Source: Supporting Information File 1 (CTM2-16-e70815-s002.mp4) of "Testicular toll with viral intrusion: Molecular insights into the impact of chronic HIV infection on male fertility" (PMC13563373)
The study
The authors compare testes and sperm of wild-type (WT) Fischer 344 rats and HIV-1 transgenic (Tg) rats, 10–12 weeks old. The Tg rats carry an HIV-1 provirus lacking gag and pol, so they express viral genes long term.

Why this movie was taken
It accompanies the computer-assisted semen analysis of motility. Both cauda epididymides were minced in M2 medium at 37°C for 10 min so that motile sperm swam out; these were put on a slide and filmed with an AmScope MU1003 camera. No stain or fluorescent marker is mentioned for this assay. The caption says WT and Tg were filmed under identical conditions, immediately after capacitation, and are shown at real-time speed. The first and last frames are single fields with no labels, clock or scale bar, so it is unsure whether the file shows WT, Tg, or one after the other. Magnification and frame interval are not given; many frames are repeats.

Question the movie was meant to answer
How do the sperm move, and does movement differ between WT and Tg males?

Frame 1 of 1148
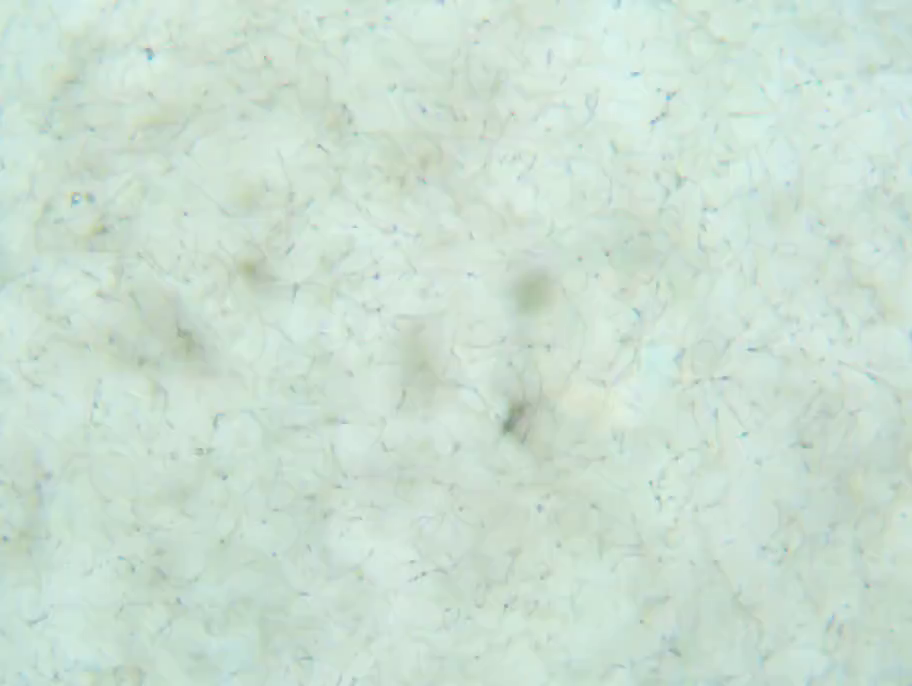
Hundreds of rat sperm, freshly released from minced cauda epididymides, are spread through the medium at high density, and this movie tests how well their flagella drive them. A rat sperm has a hooked head carrying condensed DNA and an exceptionally long flagellum, in which dynein arms slide axonemal microtubules to make the bend. Mitochondria in the midpiece and glycolysis along the tail supply ATP. From other work, acid, lactate-rich cauda fluid keeps stored sperm still, and dilution into medium starts vigorous beating as internal pH and cAMP rise [PMC6930163]. Capacitation can later make the beat larger and less symmetrical, but in rat sperm it has been followed over 1–3 h in bicarbonate–albumin medium [PMC2606034], so ten minutes in M2 may be too short for it. The experiment asks whether long-term expression of HIV-1 genes, without gag and pol and so without productive infection, weakens this machinery or its assembly in the testis and epididymis.

Here, the unstained cells appear as small dark heads and thin, often curved tails pointing in all directions, with no common alignment. A denser knot with filaments projecting from it, near the centre, is probably agglutinated sperm or sperm caught on tissue debris; the hazy bodies lie out of focus. Curved tails fit beating but also stalled flagella, so one frame cannot establish motility, and the genotype is unmarked.

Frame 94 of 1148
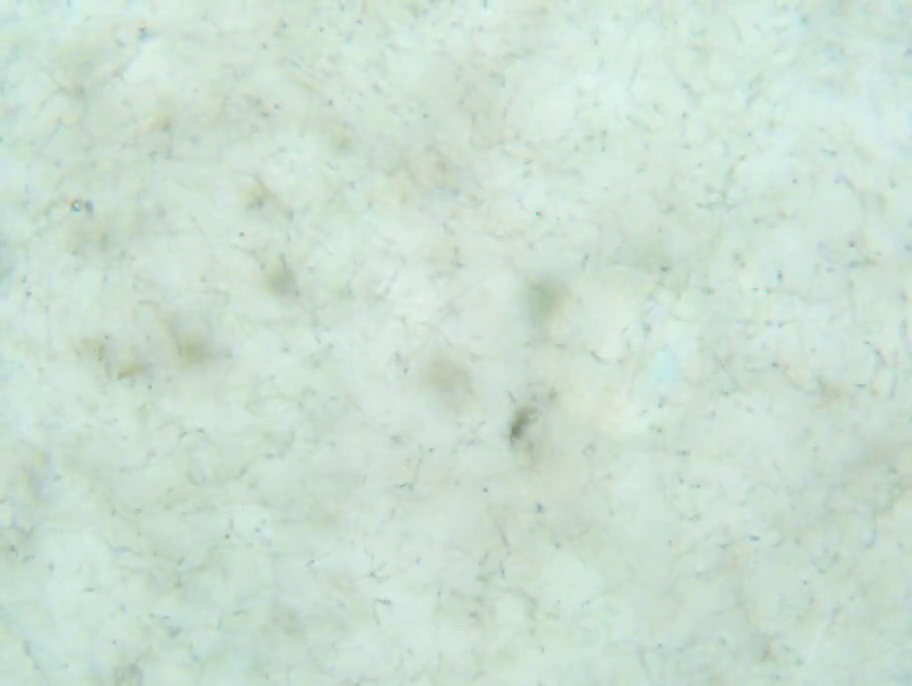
Many of these sperm are motile. The small heads and curved tails are rearranged throughout the field, while the large aggregates among them shift only slightly. Bulk flow would carry both together, so flagellar propulsion is the better explanation: dynein-driven bends push each cell through the medium, and the absence of a common direction fits independent swimming. This weakens the stalled-tail reading for much of the population, although some cells may still be immotile.

The central knot stays nearly in place but changes outline and tilt, probably because sperm held in it keep beating and tug on one another. The hazy bodies creep by different small amounts, and some to the left become more distinct, which fits a gentle drift or jostling by nearby swimmers. Individual heads can be followed only for a few tens of frames before they leave focus or cross others. Some of these short paths run forward and others stay almost in place, so progressive movement is present in part of the population; true speed and hyperactivation remain undetermined without a time or length scale, and the genotype is still unmarked.

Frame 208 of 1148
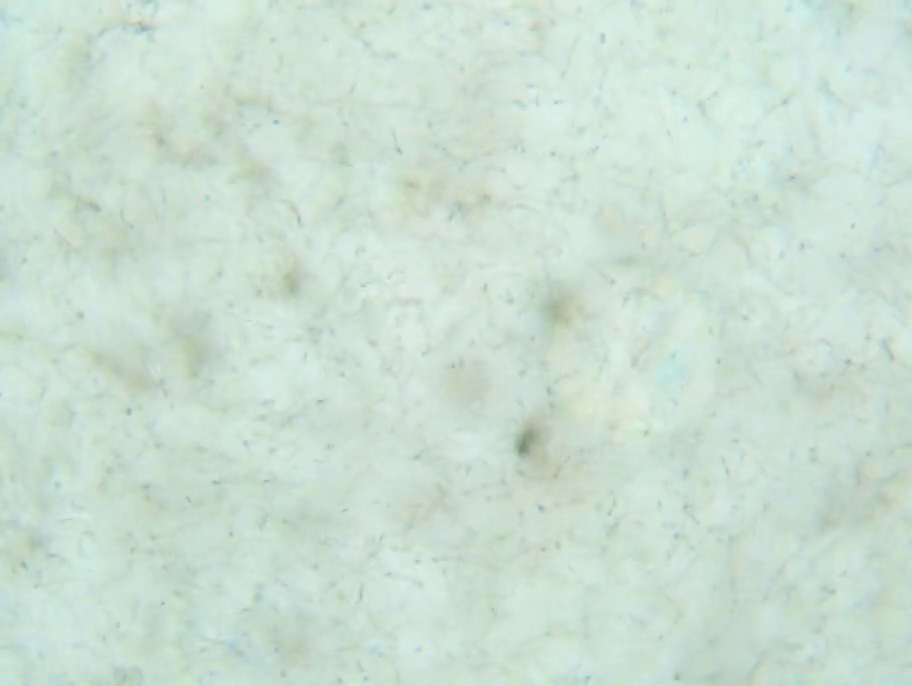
The sperm population keeps swimming with no visible loss of activity. Heads and tails take up a new arrangement at every moment sampled, in all directions, and their density looks about the same. Sustained beating means the axonemal dyneins are still being supplied with ATP, probably from midpiece respiration and tail glycolysis, since M2 normally contains pyruvate, lactate and glucose.

The central knot first leans over and lengthens, then draws back into a more upright, compact shape. A reversible swing like this fits trapped sperm whose beats add up to an uneven, changing torque, though passing swimmers or a tilt through focus could also turn it. The knot and most hazy clumps also creep the same way by small, unequal amounts. This favours a weak shared flow, perhaps slower at some depths, over the local jostling I suggested earlier. That drift is too slow to account for the free cells' rearrangement. Swimming speed, beat pattern and genotype still cannot be read.

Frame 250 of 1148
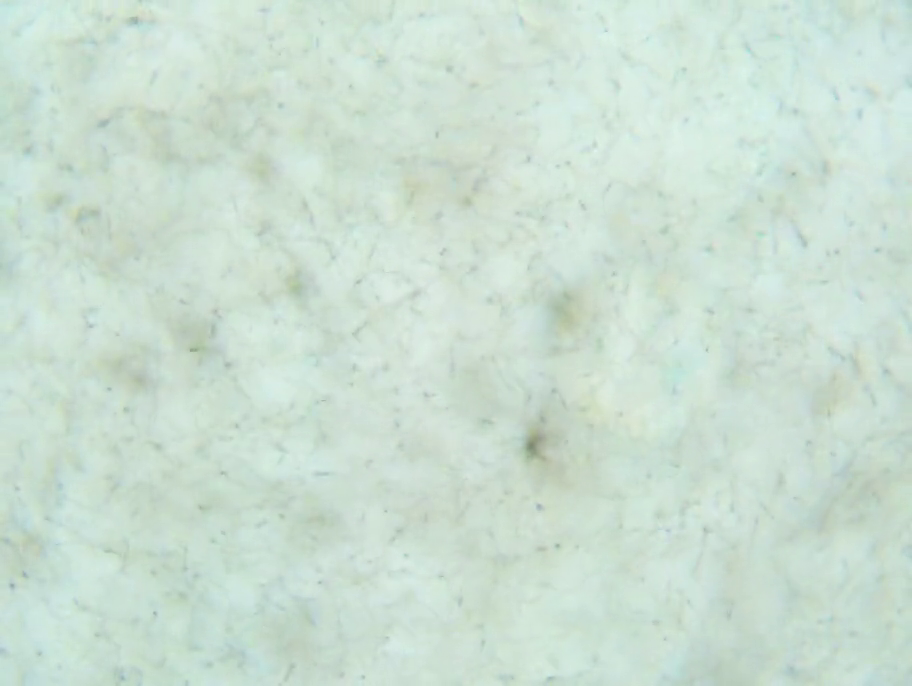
The free sperm keep swimming at undiminished density, still without a common heading, so dynein-driven beating persists across the population. Many tails now look short and fairly straight. That could be a phase of the beat or tails seen partly edge-on, and the focus seems to have shifted slightly, so I would not read it as a change in waveform.

The central knot loses its dense, slanted outline and ends as a smaller core with fine filaments splayed from it. This arrangement supports sperm anchored at a common point, with their tails radiating outward; whether heads stick to one another or to debris is unresolved. A tilt of the whole clump through focus could also reveal the filaments.

The knot and neighbouring clumps creep a short way in the same direction, supporting the weak shared flow. The round hazy body beside the knot fades almost completely, more likely by leaving focus than by breaking up, since no cells are seen dispersing from it.

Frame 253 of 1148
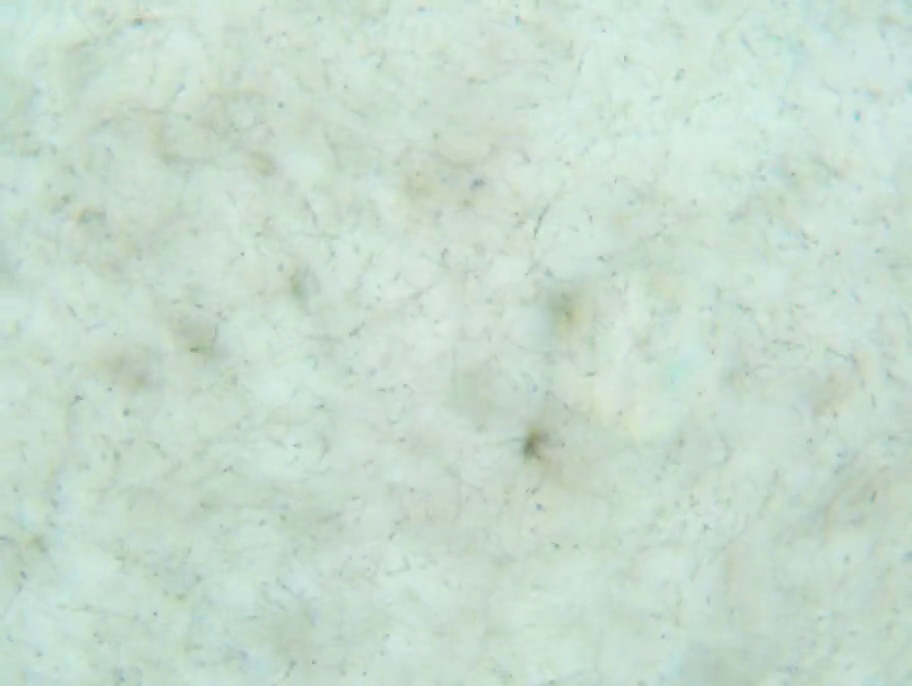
Motile and nearly stationary elements are mixed in this sperm preparation. Over these few frames, tails among the free cells turn up in new positions, but the whole picture also darkens abruptly at the last step, so the recording may jump here and not all of the change can be counted as swimming. Meanwhile a few small dark points, including one below and one to the right of the central knot, barely move. These could be heads of immotile or surface-stuck sperm, or debris; without a visible tail they cannot be counted as non-beating cells.

The knot holds its place while its fine filaments change their spread and end as a clearer star around a compact core. That supports sperm tethered at a common point with mobile tails, though refocusing could contribute. The neighbouring hazy clumps hardly shift, so flow over this short step is negligible. The interval is too brief, and its last step too irregular, to judge progressive movement.

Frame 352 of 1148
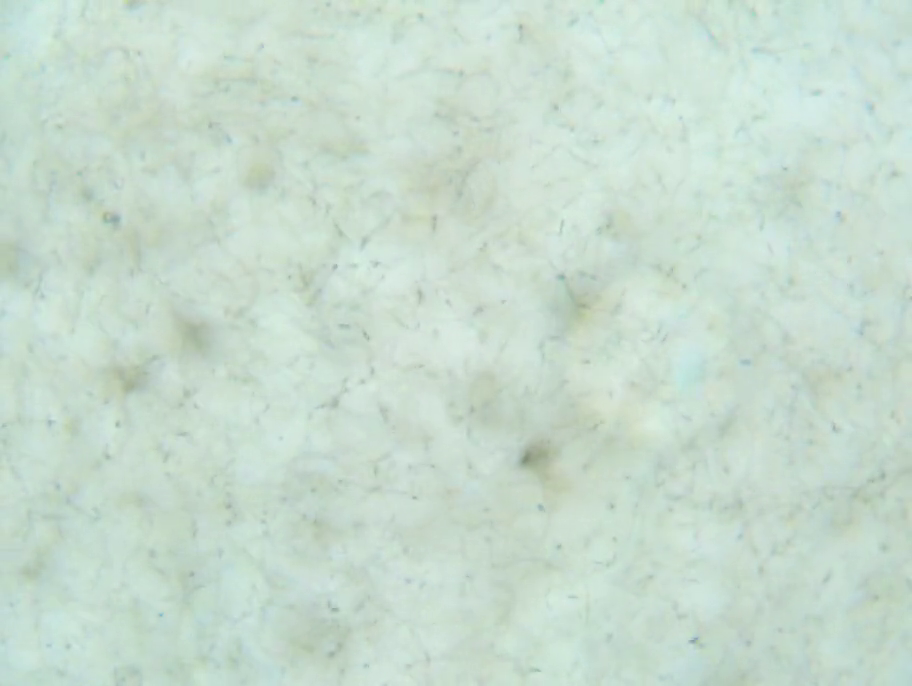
The free sperm remain active, with their heads and tails rearranged at every moment sampled and no visible loss of cells from the field. The population's flagella therefore still have enough ATP to keep dynein working, but this does not measure beat strength.

The central knot's fan of filaments opens to one side, draws together into a compact upright form, then splays sideways again as the core creeps a little. This repeated reorientation around a persistent core further supports trapped, beating tails exerting a changing torque, although tilt and focus may contribute. The hazy body that had faded beside the knot becomes visible again, as expected if it had only left focus.

A round body among the left-hand clumps drifts sideways and sharpens while those clumps barely shift, and the knot creeps in a different direction. Even so, more of the blurred bodies drift toward the knot's side of the field than away from it. A weak shared flow that varies with depth and place therefore fits better than one uniform current, with stirring by swimmers a possible addition. The round body could be a shed cell or a bubble. A dark point beneath the left clumps stays almost fixed, so it is stuck, immotile or debris.

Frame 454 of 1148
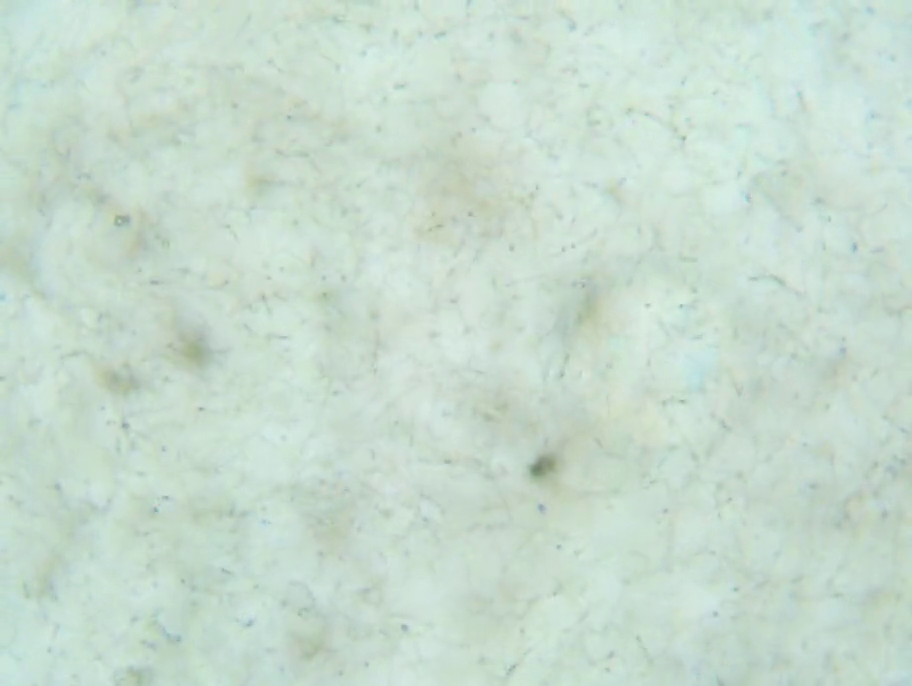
The free sperm keep beating: heads and tails still change arrangement at each moment sampled, with no common heading. Fewer tails look crisp around the middle of the field by the end. Because the hazy clumps change sharpness too, cells shifting in depth explain this better than loss of motility.

Between the left clumps and the central knot, a small tuft of filaments darkens around a common point, then blurs and is lost among the swimmers. It is probably a smaller group of joined sperm passing through focus, though chance crossing of tails could look similar.

The knot loses its blurred side plume, swings upright, then slants again and ends as a dense, lobed core, as expected if tethered tails are still pulling unevenly. It creeps obliquely while the dark point just below it stays put. That point is therefore probably stuck to the glass, and the creep is real movement in the fluid rather than stage drift. The knot, the haze beside it and several other bodies still creep in a similar direction, while the two left clumps shift differently, so the current is shared but uneven.

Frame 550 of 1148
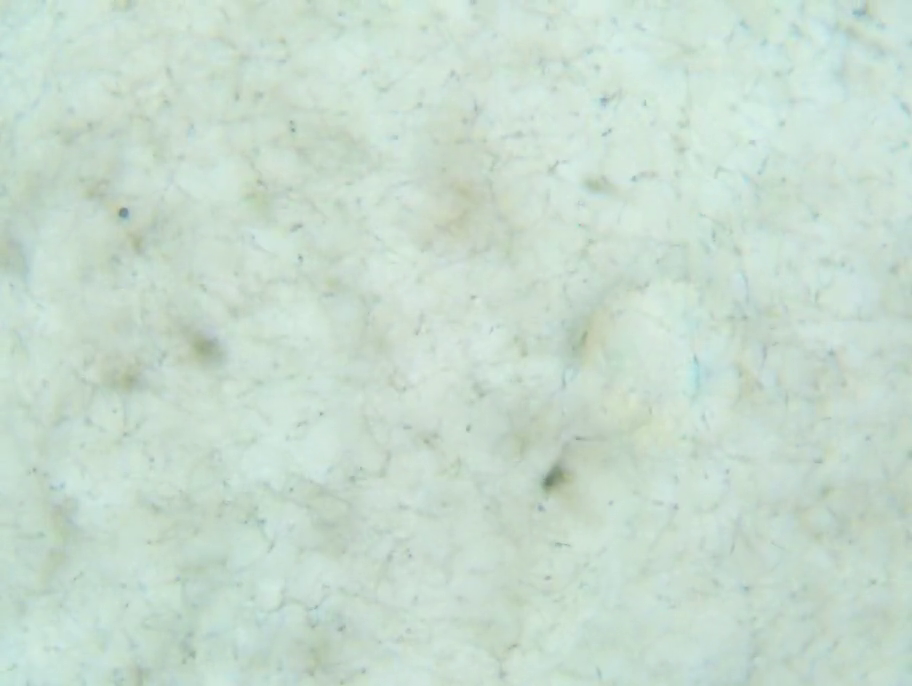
The free sperm are still being driven by their flagella: heads and tails lie in new arrangements at every moment sampled, in all directions, with no clear loss of cells. ATP supply and dynein activity therefore appear to be holding up, although a change in beat shape would be missed at this resolution.

The central knot contracts to a compact, upright form, broadens into a slanted one, then ends upright again with a thin filament reaching out from its top. This is probably a tethered sperm tail coming into view, though a passing swimmer could overlap it. The knot's core creeps obliquely away from the left clumps, continuing a course it has held since the start. The nearer clump shifts sideways, its partner hardly moves and the round body edges another way. A steady path of this kind is easier to explain by a slow, uneven current than by random stirring from swimmers.

The round body also changes from a bright-centred ring to a dark disc and stays so. A refractile sphere shifting relative to focus explains this, making a bubble or droplet more likely than a shed cell, without excluding one.

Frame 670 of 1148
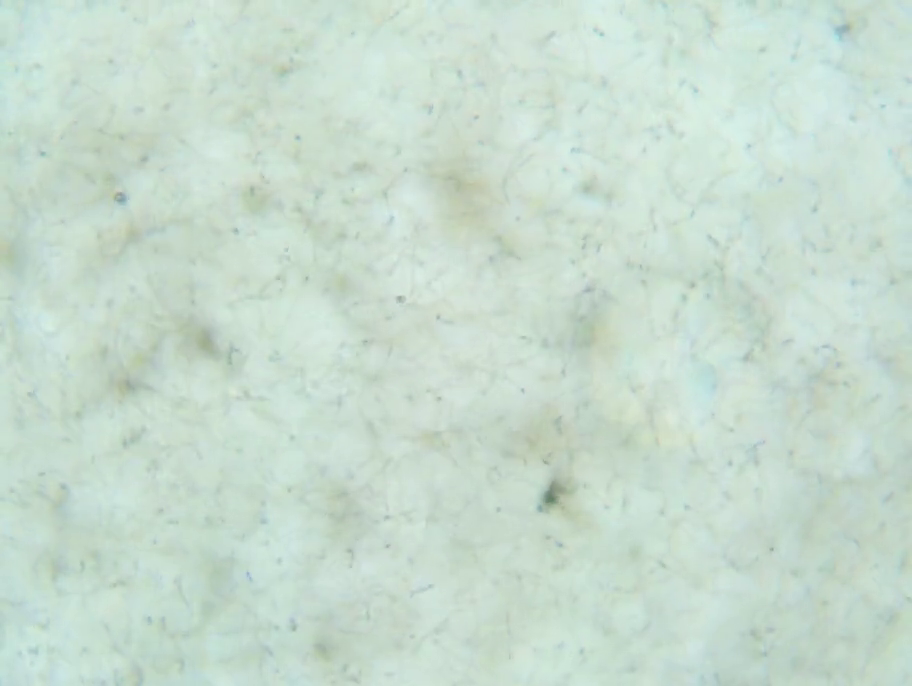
The free sperm keep propelling themselves, with heads and tails rearranged at every moment sampled, no shared heading and no clear loss of cells. The axonemes therefore remain powered: the heads that can be followed briefly travel about as far per frame as before, though this cannot show hyperactivation.

The central knot first draws into a compact, upright core, then broadens and opens to one side, ending with short filaments splayed around it. This repeated closing and opening again fits tethered tails pulling unevenly, with focus contributing. The core also creeps toward the stuck point below and now nearly overlaps it, while the round body on the left edges the opposite way, so any current must differ from place to place or with depth.

That round body regains its pale centre, supporting a refractile sphere passing through focus. A much smaller ring appears between the left clumps and the knot, stays almost still, then shifts slightly. It could be a cytoplasmic droplet shed by a maturing sperm, or a tiny bubble; it shows no propulsion of its own.

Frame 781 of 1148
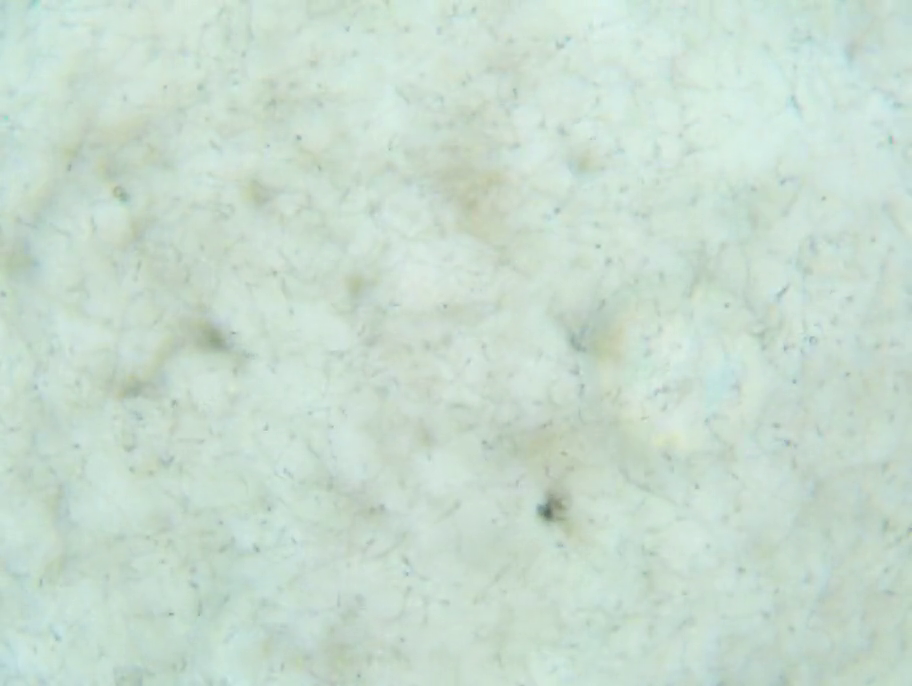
The free sperm are still swimming under flagellar power: heads and tails occupy new arrangements throughout, with no shared heading and no clear thinning of the population. Many look faint or short-tailed at the end, but the round body on the left has also blurred to a pale ring, so a shift in depth or focus explains this better than failing motility.

The small ring between the left clumps and the knot moves toward the knot's side of the field, turns back a little and is then lost, all while still far from the knot itself. With no visible tail, it is probably a passive droplet or bubble. Its quick reversal fits eddies from passing swimmers better than the slow drift of the clumps does.

The central knot stretches obliquely, contracts around a dark core and continues creeping until it covers the stuck point; a pale spot begins to show at its edge. A darker strand now seems to bridge the two left clumps, and filaments emerge from a haze beside the large pale disc. Both could be strands of joined sperm or mucus coming into focus, rather than new agglutination.

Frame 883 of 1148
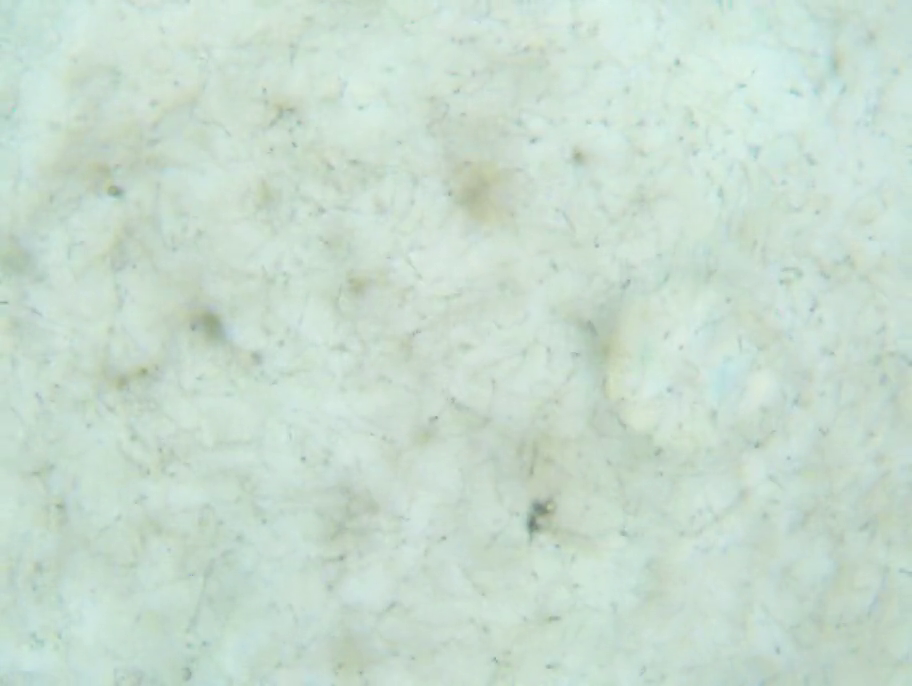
The free sperm are still swimming on dynein power, with heads and tails in new arrangements throughout. Between the left clumps and the knot, several tails briefly lie nearly parallel, then disperse. This is more likely a chance alignment or local shear than a lasting sperm train. Many tails that looked faint are distinct again at the end, along with several hazy clumps and the round body. This recovery supports the depth or focus explanation over failing motility.

The central knot lengthens upright, swings oblique, then opens into a forked, upright form as its core creeps further toward the left, reversing the sideways course it held earlier. The renewed turning fits tethered tails pulling unevenly. The pale spot at its edge grows clearer and brighter, perhaps a trapped droplet or bubble, or a gap between cells.

The strand between the two left clumps thins until clear medium lies between them at the end. It was probably sperm or mucus passing through focus rather than a firm link. Beat pattern and genotype remain unresolved.

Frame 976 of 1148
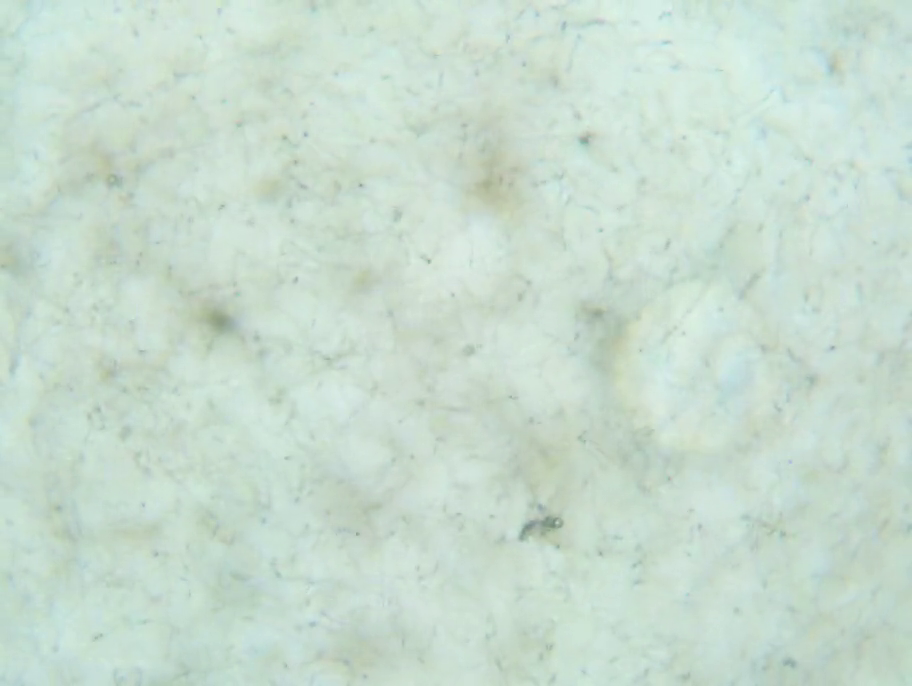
The free sperm are still swimming under flagellar power: between samples they take up new arrangements in all directions, with no shared heading or clear loss of cells. By contrast, a small round body midway between the left clumps and the large pale disc stays almost fixed late in the interval, only changing from dark to ring-like. It is probably a droplet or bubble shifting relative to focus, so the swimmers' rearrangement still needs propulsion rather than bulk flow.

The central knot tips from upright to oblique, then nearly flat, early on; it briefly looks more compact before stretching out again. Tethered tails pulling unevenly remain the likely cause, although passing swimmers could also turn it. The knot also creeps clear of the stuck point, which reappears beside it exactly where it was, so the knot passed over it without dislodging it. The pale spot at the knot's edge resolves into a dark-rimmed, bright-centred ring that stays with it, favouring an attached refractile droplet or bubble over a gap between cells.

The left clump and the clumps nearer the top creep one way and the knot another, so the slow current is no longer shared across the field. Beat pattern and genotype remain unresolved.

